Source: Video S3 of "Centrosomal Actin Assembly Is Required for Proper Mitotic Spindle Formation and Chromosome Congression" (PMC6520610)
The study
The authors film actin and microtubules in dividing mammalian somatic cells (mouse NIH 3T3 fibroblasts and human RPE-1 epithelial cells) and ask whether and how actin is involved in early mitosis.

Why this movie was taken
It is part of the basic description of actin in living cells, from mitotic entry until a metaphase plate has formed. No inhibitor is mentioned for this movie. RPE-1 cells stably express a shuttling actin nanobody fused to TagGFP2, which labels endogenous actin in cytoplasm and nucleus (green); microtubules are stained with SiR-tubulin (shown in red). DNA is not labelled. Confocal imaging. Three panels show the same field: left actin, middle microtubules, right merge. The printed clock is min:s and runs from 00:00 to 15:00 over 61 frames, so about 15 s per frame if evenly spaced. Scale bar 5 µm according to the caption.

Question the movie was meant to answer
How is actin distributed in the cell during mitotic entry, does this change over time, and how does it relate in space and time to the microtubules?

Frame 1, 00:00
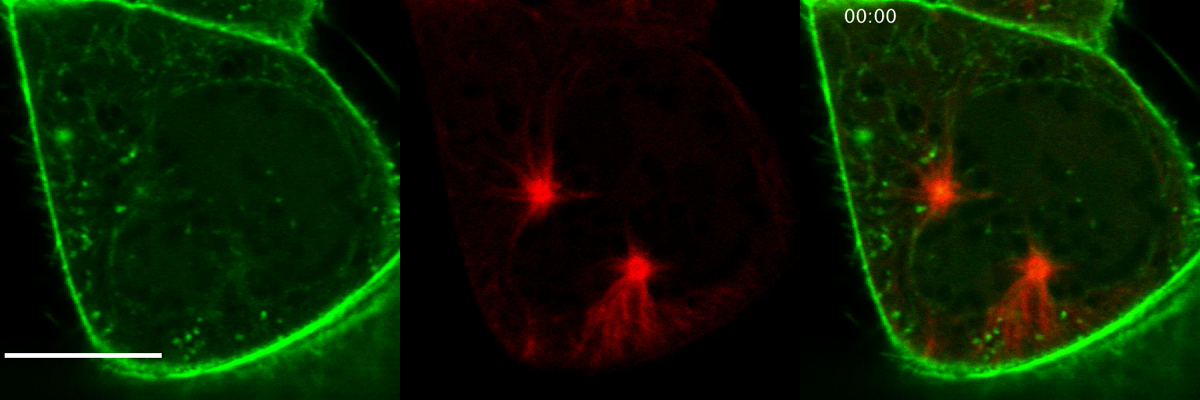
This RPE-1 cell is passing from prophase into prometaphase, and its nuclear envelope is probably already leaky. The nuclear region holds about 60% as much diffuse tubulin as the cytoplasm, and slightly less actin; in other cells of this study with intact prophase nuclei, tubulin is almost absent from the nucleus and the shuttling nanobody is brighter there than outside. Small dark spots in both signals are probably condensed chromosomes, although DNA is unlabelled. The two centrosomes have already separated, and each nucleates a bright microtubule aster beside the nuclear region. The lower aster sends a fan of microtubules toward the nearby cortex and appears to sit in an indentation of the nucleus; in other cells, envelope-bound dynein keeps centrosomes tethered to the nucleus (PMC2850381).

In mitosis generally, microtubules next capture chromosomes and the asters become the poles of a bipolar spindle, while cortical actomyosin rounds and stiffens the cell. Whether actin also acts near the centrosomes and spindle is what this recording can explore by following both polymers together.

Actin is concentrated in the cortex, which bears short protrusions and borders neighbouring cells. The cytoplasm holds actin puncta, perhaps on vesicles, and fine filaments. An actin-labelled line follows part of the nuclear margin. Both asters already carry a faint actin haze, with short filaments at the lower one, but no long spikes, which gives a baseline for later change.

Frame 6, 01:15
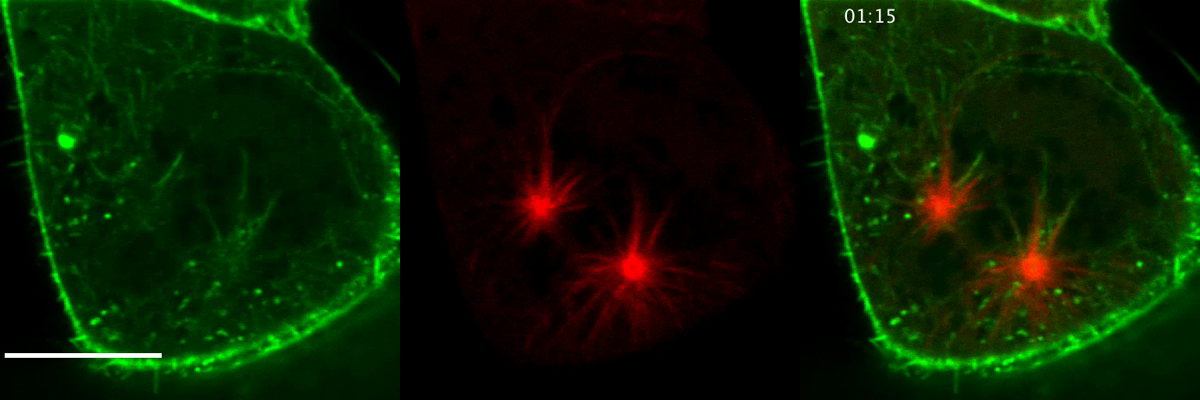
The nuclear barrier is failing, and both polymers are growing into the space it enclosed. Diffuse tubulin in the nuclear region climbs to nearly the cytoplasmic level by 00:30, leaving only small chromosome-sized dark spots, so the envelope is probably permeable before the inward microtubule bundles become long. The lower aster, whose fan was directed mainly toward the cortex, then sends stiff bundles inward and becomes nearly radial. The upper aster also gains rays, and the lower-left lobe's outline fades. Actin and microtubule arcs still follow the far margin. They do not prove that the envelope is intact there, because in RPE-1 and U2OS cells a perinuclear actin network can remain on envelope remnants after breakdown (PMC13258745).

Actin changes with the microtubules: the haze at both asters brightens by 00:15, and spikes at the lower aster lengthen over the next minute. They run along the inward bundles, with the longest extending beyond the visible microtubule signal; shorter spikes form at the upper aster. Actin is probably polymerising along or guided by microtubules, though transport of existing filaments is possible. Whether these spikes help clear the envelope or organise the spindle cannot be told yet.

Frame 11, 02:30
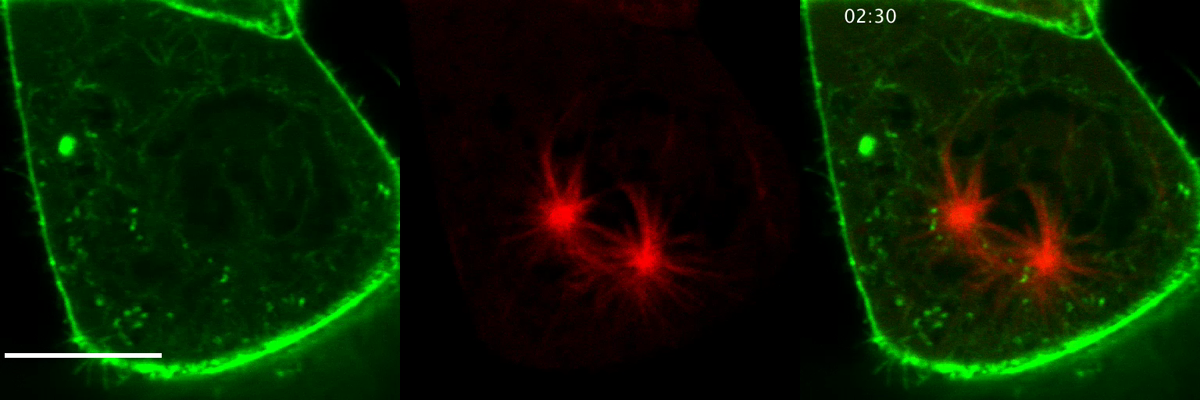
The cell is in early prometaphase: its two asters begin to interact while microtubules probe the former nuclear space. From about 01:30 microtubules bridge the asters on their cytoplasmic side, and the bridge thickens; a long ray from the upper aster also briefly crosses the lower aster's inward bundle. The asters draw together, shortening the distance between them by about a sixth since 01:15 and a quarter since the start, as both move into the former nuclear region. The poles are not yet being pushed apart; loss of envelope anchorage might explain this, though rotation in depth is possible. Some inward bundles now curve around dark gaps, probably chromosomes.

The actin spikes are transient. They fade at the upper aster by about 02:00 but still flank the lower aster's rays then, and largely leave that aster by 02:30, while thin filaments appear deeper inside. At 02:15 one runs along a long microtubule ray, but a wavy neighbour has no clear microtubule partner, so actin there may not need continuous microtubule guidance. Whether the spikes moved inward or disassembled and new filaments formed is unresolved.

The actin and microtubule arcs at the far nuclear margin become fragmented, consistent with dispersal of envelope remnants. The lower cortex meanwhile consolidates into a smoother, brighter band, probably part of mitotic cortical remodelling.

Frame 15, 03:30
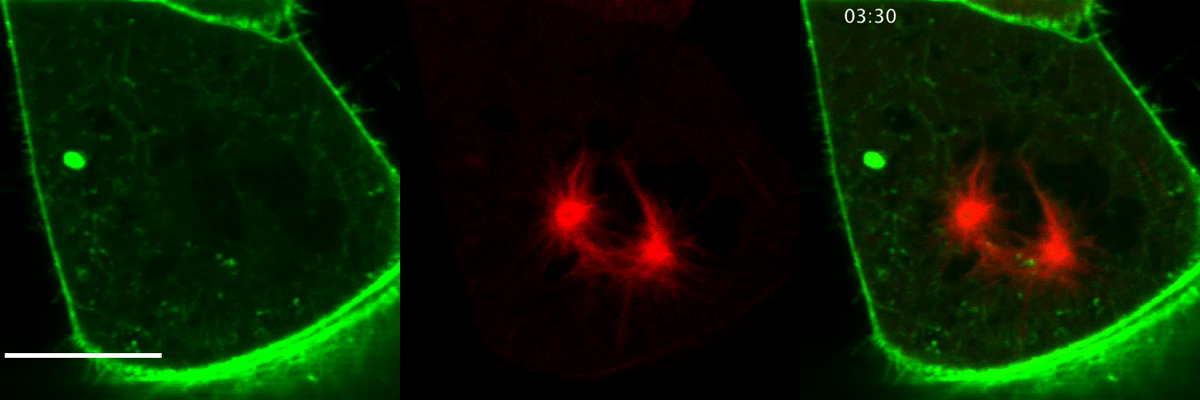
The cell is in early prometaphase and is reorganising its microtubules without lengthening the spindle: the poles keep nearly the same spacing while the bridge between them becomes denser. Opposing motors may be balanced here, though movement in depth is not visible. The lower aster's inward bundle, hooked at 02:30, straightens and tapers by 03:00, and with the upper aster's bundles it flanks a dark gap. These are probably microtubules engaging chromosomes, though neither kinetochores nor DNA is labelled. Many of the lower aster's outer rays look shorter, consistent with faster mitotic microtubule turnover.

The dark, chromosome-sized pockets draw away from the far nuclear margin toward the asters between about 02:45 and 03:30. Contraction of perinuclear actomyosin pushes peripheral chromosomes inward in other human cells (PMC13258745). Here the last traces of the actin arc do not clearly move with the pockets, so microtubule pulling or a shift of the cell through the plane could also explain it.

The internal actin filaments prove transient, mostly fading by about 03:00, so no lasting actin scaffold forms around the asters in this plane. A small cluster of actin puncta stays beside the lower pole, perhaps on vesicles held by microtubules. Along the lower border, a second actin band separates from the cortex from 03:00, probably a neighbouring cell's edge as this cell begins to retract.

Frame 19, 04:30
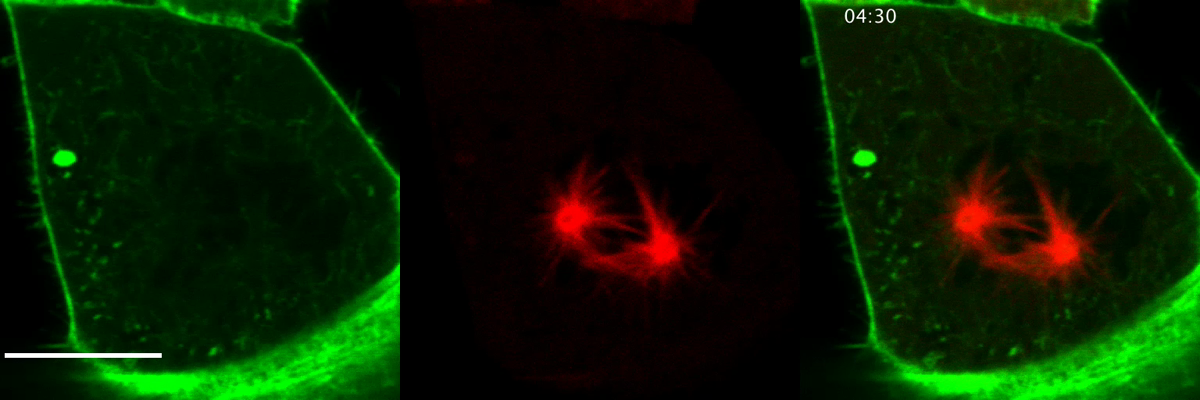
The cell is converting two linked asters into an early bipolar spindle. A second set of microtubule bundles joins the poles across the nuclear side, clear by 04:00 and sharper by 04:30. With the older cytoplasmic bridge, these bundles enclose a dark gap, probably holding chromosomes. Antiparallel overlap between the asters could supply such links, though the plane may also have reached existing ones. Pole spacing still hardly changes. The lower aster also extends a thin, straight ray along the outer dark region, visible from 03:45 and stronger later, perhaps stabilised by chromosome contact, while its ray toward the lower cortex becomes shorter and fainter.

Actin does not accumulate on the new bundles. The puncta beside the lower pole disappear by 04:30, so they were not stably held there; others remain mostly near the periphery.

At the lower border, the two actin bands merge into a broad, fibrous zone. This weakens my earlier idea of retraction from a neighbour; overlapping cell edges or a sloping cortex may explain it better.

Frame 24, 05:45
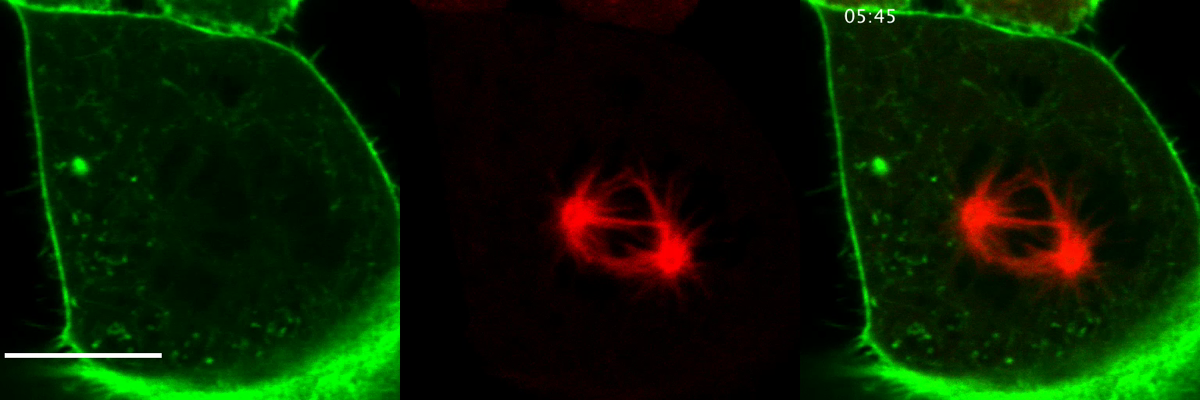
The cell is closing the outline of its early spindle. From about 05:00 the poles' bundles on the nuclear side bend toward each other, and by 05:45 they form an arch around a dark gap. Inside it, the central bundle condenses into a straight pole-to-pole bridge. Crosslinkers and motors probably zip antiparallel microtubules together, with the arch perhaps bending around chromosomes. Pole spacing grows barely, if at all, so sustained elongation has not begun.

The lower aster's long outer ray bends by 05:30 and is gone from this plane by 05:45, leaving many short rays. This weakens my idea that chromosome contact had stabilised it.

Actin still does not build up on the spindle; its puncta remain between the lower pole and the cortex and near the opposite edge. The main actin change is cortical: the angular upper outer margin becomes smoothly convex and the opposite edge shifts slightly inward, while fine spikes remain outside. This fits mitotic rounding under cortical tension, with some spikes perhaps retraction fibres.

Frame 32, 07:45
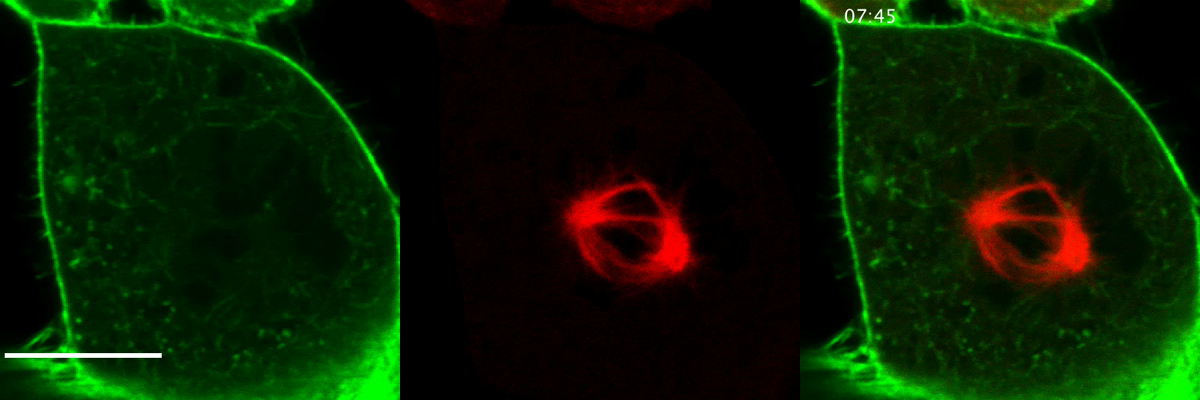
The cell is compacting its early spindle into a closed, bipolar cage while rounding continues. The lower aster loses most of its outward rays by about 06:30, leaving a compact pole, while the pole-to-pole bundles persist; the arch sharpens and the opposite bundles bow outward. This fits rapid turnover of free astral microtubules, with bundled ones protected by crosslinking. Pole spacing stays nearly constant. Dark patches lie outside the spindle too, especially beyond the lower pole, so unlabelled chromosomes may surround it as well as occupy its gaps.

Actin stays off the spindle, but more fine filaments appear in the surrounding cytoplasm, some curving around the clear spindle region by 07:45. They have no visible microtubule partners, suggesting a separate cytoplasmic network. A bright actin body near one edge fades abruptly after 06:30, perhaps a transient vesicle coat, or it left focus.

That edge moves inward, fibres multiply at its lower corner, probably retraction fibres, and the broad lower actin zone shrinks.

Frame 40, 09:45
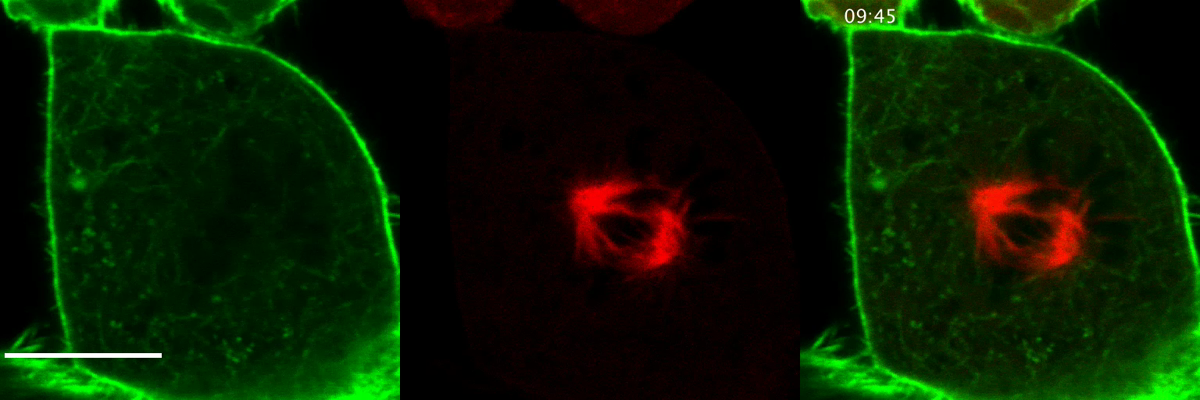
The cell is remodelling its prometaphase spindle rather than elongating it. The arch on the nuclear side loses its continuous link to the lower pole by about 08:30, the straight bridge bends and frays, and both poles broaden, so the closed cage was temporary. Chromosome movements or a tilting spindle could explain this in a single plane; pole spacing does not grow. From 08:00 the lower pole regrows a thin ray toward the nearest cortex, most distinct around 08:30–08:45 and still faintly present at 09:45, with shorter rays running between finger-like dark pockets. These may be microtubules passing chromosome arms. Until about 08:15 the pockets surround the spindle on most sides; by 09:45 they begin to collect into a loose band crossing it between the poles, perhaps the start of congression, but no metaphase plate can be recognised yet.

Actin still does not build up on the spindle. Its fine filaments become more widespread in the surrounding cytoplasm, densest in the upper corner away from the spindle by 09:45, when filaments also extend from a bright actin spot near the cortex, perhaps a nucleation site. This supports a separate cytoplasmic network. Both side margins move inward, so rounding continues.

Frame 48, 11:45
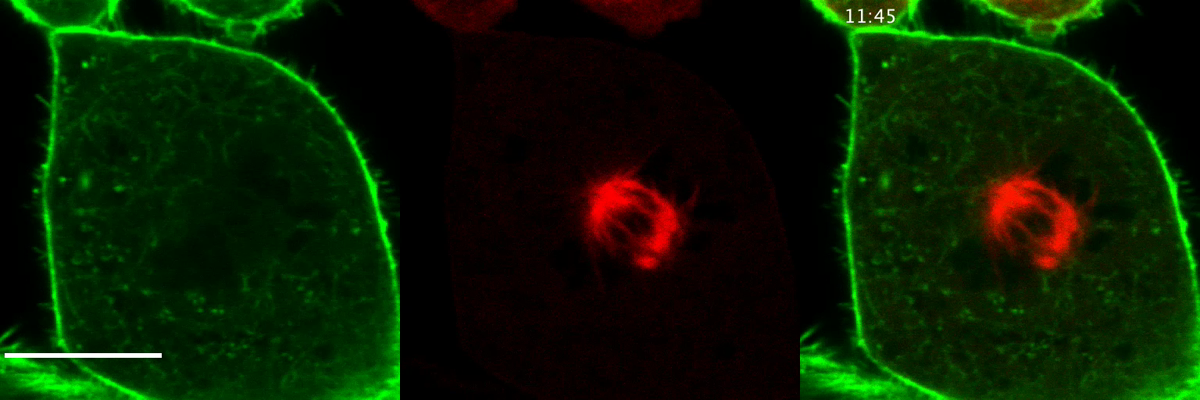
The cell is gathering its probable chromosomes across the spindle, the approach to a metaphase plate. The dark pockets free of both polymers, which were spread around the cage, now form a band about 1.5 times longer than wide that crosses the spindle roughly at right angles to the line between its poles. In other cells of this study such pockets coincide with stained DNA, so this is probably congression in late prometaphase; a few pockets still lie apart beyond the lower pole. Microtubules draw into a tighter cage with smaller gaps, and pole spacing falls further. From 10:45 the lower pole resolves into a bright, separate focus at one end of its bundle mass, consistent with pole focusing or a tilted spindle turning through the plane. The lower pole's thin cortical ray, still faint at 10:30, is then largely lost, so it was another transient contact.

Actin filaments remain dispersed outside the cage. From 11:00 some approach the lower pole and a curved, comet-like one appears by 11:30, perhaps a vesicle with an actin tail, but none accumulates on spindle bundles. The actin body near the side cortex fluctuates, is bright at 10:15 and 11:00 and nearly fades by 11:45. Its filaments do not persist, weakening the idea of a stable nucleation site. The broad lower actin zone largely disappears, consistent with further rounding.

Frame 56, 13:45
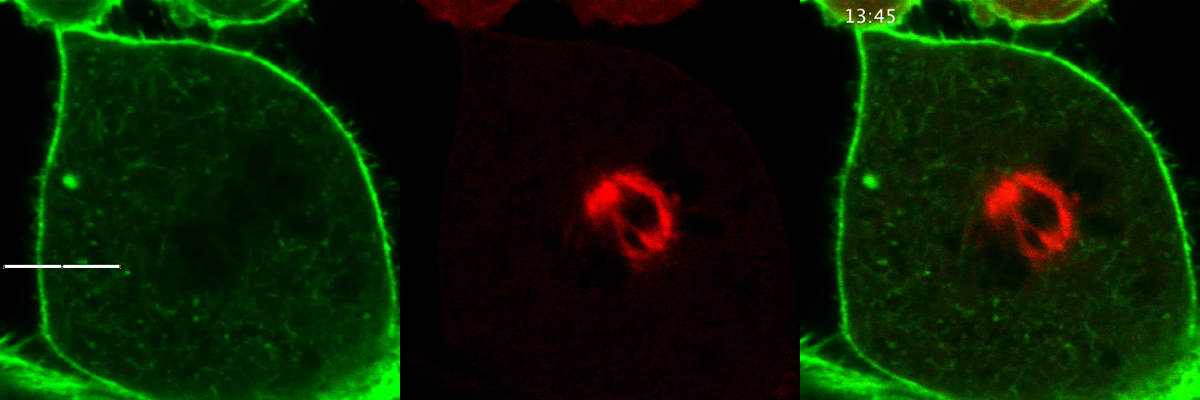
The cell is tightening a plate-like belt of probable chromosomes while its spindle opens into a ring-like section. The dark pockets now merge into an almost continuous band flanking the spindle on both sides and crossing its gaps, nearly perpendicular to the pole axis and about a third narrower than the excluded zone was at 08:15. This looks like late congression or an early metaphase plate, although DNA is unlabelled and one pocket still lies off the band. From about 12:30 several small spindle gaps give way to one large one, crossed near the lower pole by a thin strand. The spindle is probably tilting through the plane or bundling its microtubules around chromosomes. The lower pole's separate focus fades into the ring by 13:45, weakening the idea of lasting pole focusing. The upper pole extends a short ray toward a dark pocket, lost by 13:00; a fainter, curved ray then appears on its other side.

Actin still avoids the spindle, although filaments run close to the upper pole by 13:30. Puncta thin out in the lower cytoplasm while the dispersed filaments persist. The actin body near the side cortex rebrightens by 12:30, now compact and lacking filaments, then drifts cortexward and dims by 13:45, perhaps an actin-coated vesicle.

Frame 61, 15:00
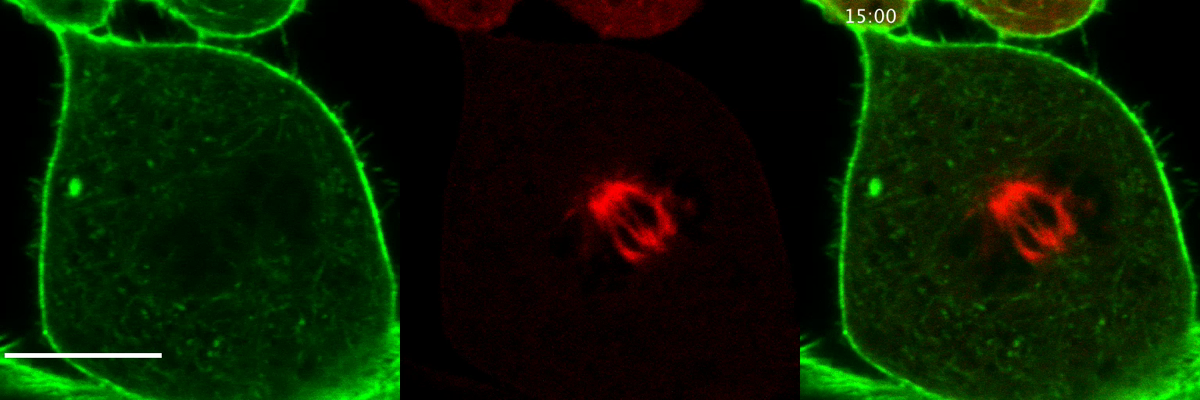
The cell ends the movie with a plate-like belt of probable chromosomes crossing its spindle, which fits late prometaphase or an early metaphase plate. Dark pockets on both flanks and in the spindle's gaps still line up roughly perpendicular to the pole axis, although the belt is not sharply compact and unlabelled DNA prevents certainty. From 14:15 a strand divides the large gap, and by 15:00 several bundles fan from the broad upper pole toward a split lower end. Crosslinked bundles probably separate around chromosomes, and the spindle becomes shorter in this plane, which tilt would also explain. The upper pole's thin outward ray sharpens at 14:00 and persists faintly. No chromosome separation is seen, so anaphase has not begun.

Actin remains in the cortex and in a dispersed, shifting filament network that leaves the spindle clear. The actin body near the side cortex stretches by 14:30, then compacts slightly farther inward, so its earlier cortexward drift did not continue.

Over the whole recording, actin thus associates closely with microtubules mainly in brief spikes just after the envelope probably became permeable, whereas later cytoplasmic actin forms a largely separate network during rounding and chromosome gathering. What those spikes do would require perturbation to test.

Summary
This RPE-1 cell passes from envelope breakdown through prometaphase to a plate-like arrangement of probable chromosomes, while its two filament systems associate closely only briefly. At 00:00 separated centrosomes carry asters with a faint actin haze beside an already leaky nuclear region, which fills with diffuse tubulin by 00:30. The asters then send bundles inward, and actin spikes lengthen along them until about 01:30. The spikes fade at the upper aster by 02:00 and largely at the lower by 02:30; deeper internal filaments mostly go by 03:00.

Microtubules bridge the asters from 01:30 and enclose a cage by 05:45, probably by crosslinking antiparallel bundles. Long outward rays are mostly lost by 06:30. Dark pockets, probably chromosomes, draw in from the far nuclear margin around 02:45–03:30, surround the spindle until about 08:15, then gather by 11:45 into a band perpendicular to the pole axis that lasts to 15:00. The spindle never lengthens lastingly in this plane. The cortex meanwhile becomes rounder, presumably under actomyosin tension.

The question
Largely answered for this cell. Actin begins in the cortex, puncta, cytoplasmic filaments and a perinuclear line (00:00), adds spikes along inward aster microtubules (00:15–02:00) and filaments deeper inside (about 02:15–02:30). Filaments in the upper cytoplasm thin out around 03:30–05:30 and then spread again, densest from about 09:30, outside the spindle. Cortical actin persists throughout. The close relation to microtubules is therefore brief and follows the first leakage of the nucleus; later actin leaves the spindle clear, although some filaments run near its poles.

The movie shows one cell, apparently in one plane, without DNA or envelope markers. It cannot show what the spikes do, and the plate-like stage is inferred from where both polymers are excluded. Overall brightness is held nearly constant between frames, so slow intensity changes are unreliable. If the bar is 5 µm, the poles are only about 2–4 µm apart, smaller than expected, so distances are best read as proportions.

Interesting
1. The longest spikes outran visible microtubules at 01:15, and one wavy filament at 02:15 had no clear partner. Microtubules may start or guide actin growth without being needed continuously. Moderate confidence, since thin microtubules may be undetected. Test: acute nocodazole, Arp2/3 or formin inhibition, and an envelope marker.

2. The in-plane distance between poles falls by about a quarter by 02:30, recovers slightly by 06:00, then falls to roughly half its starting value by 15:00, even as probable chromosomes gather between the poles. The spindle may tilt, or opposing motors may keep it short; SiR-tubulin, a taxane derivative, might also restrain it. Confident in the shortening seen here, not its cause. Test: three-dimensional imaging with centrosome and DNA markers, comparing cells without SiR-tubulin.

3. A compact actin body near one side cortex, bright at 03:30, fades, rebrightens and briefly bears filaments. It may be a vesicle repeatedly coated with actin, or one object moving through focus. Low confidence. Test: fast z-stacks with endosome and Arp2/3 markers.

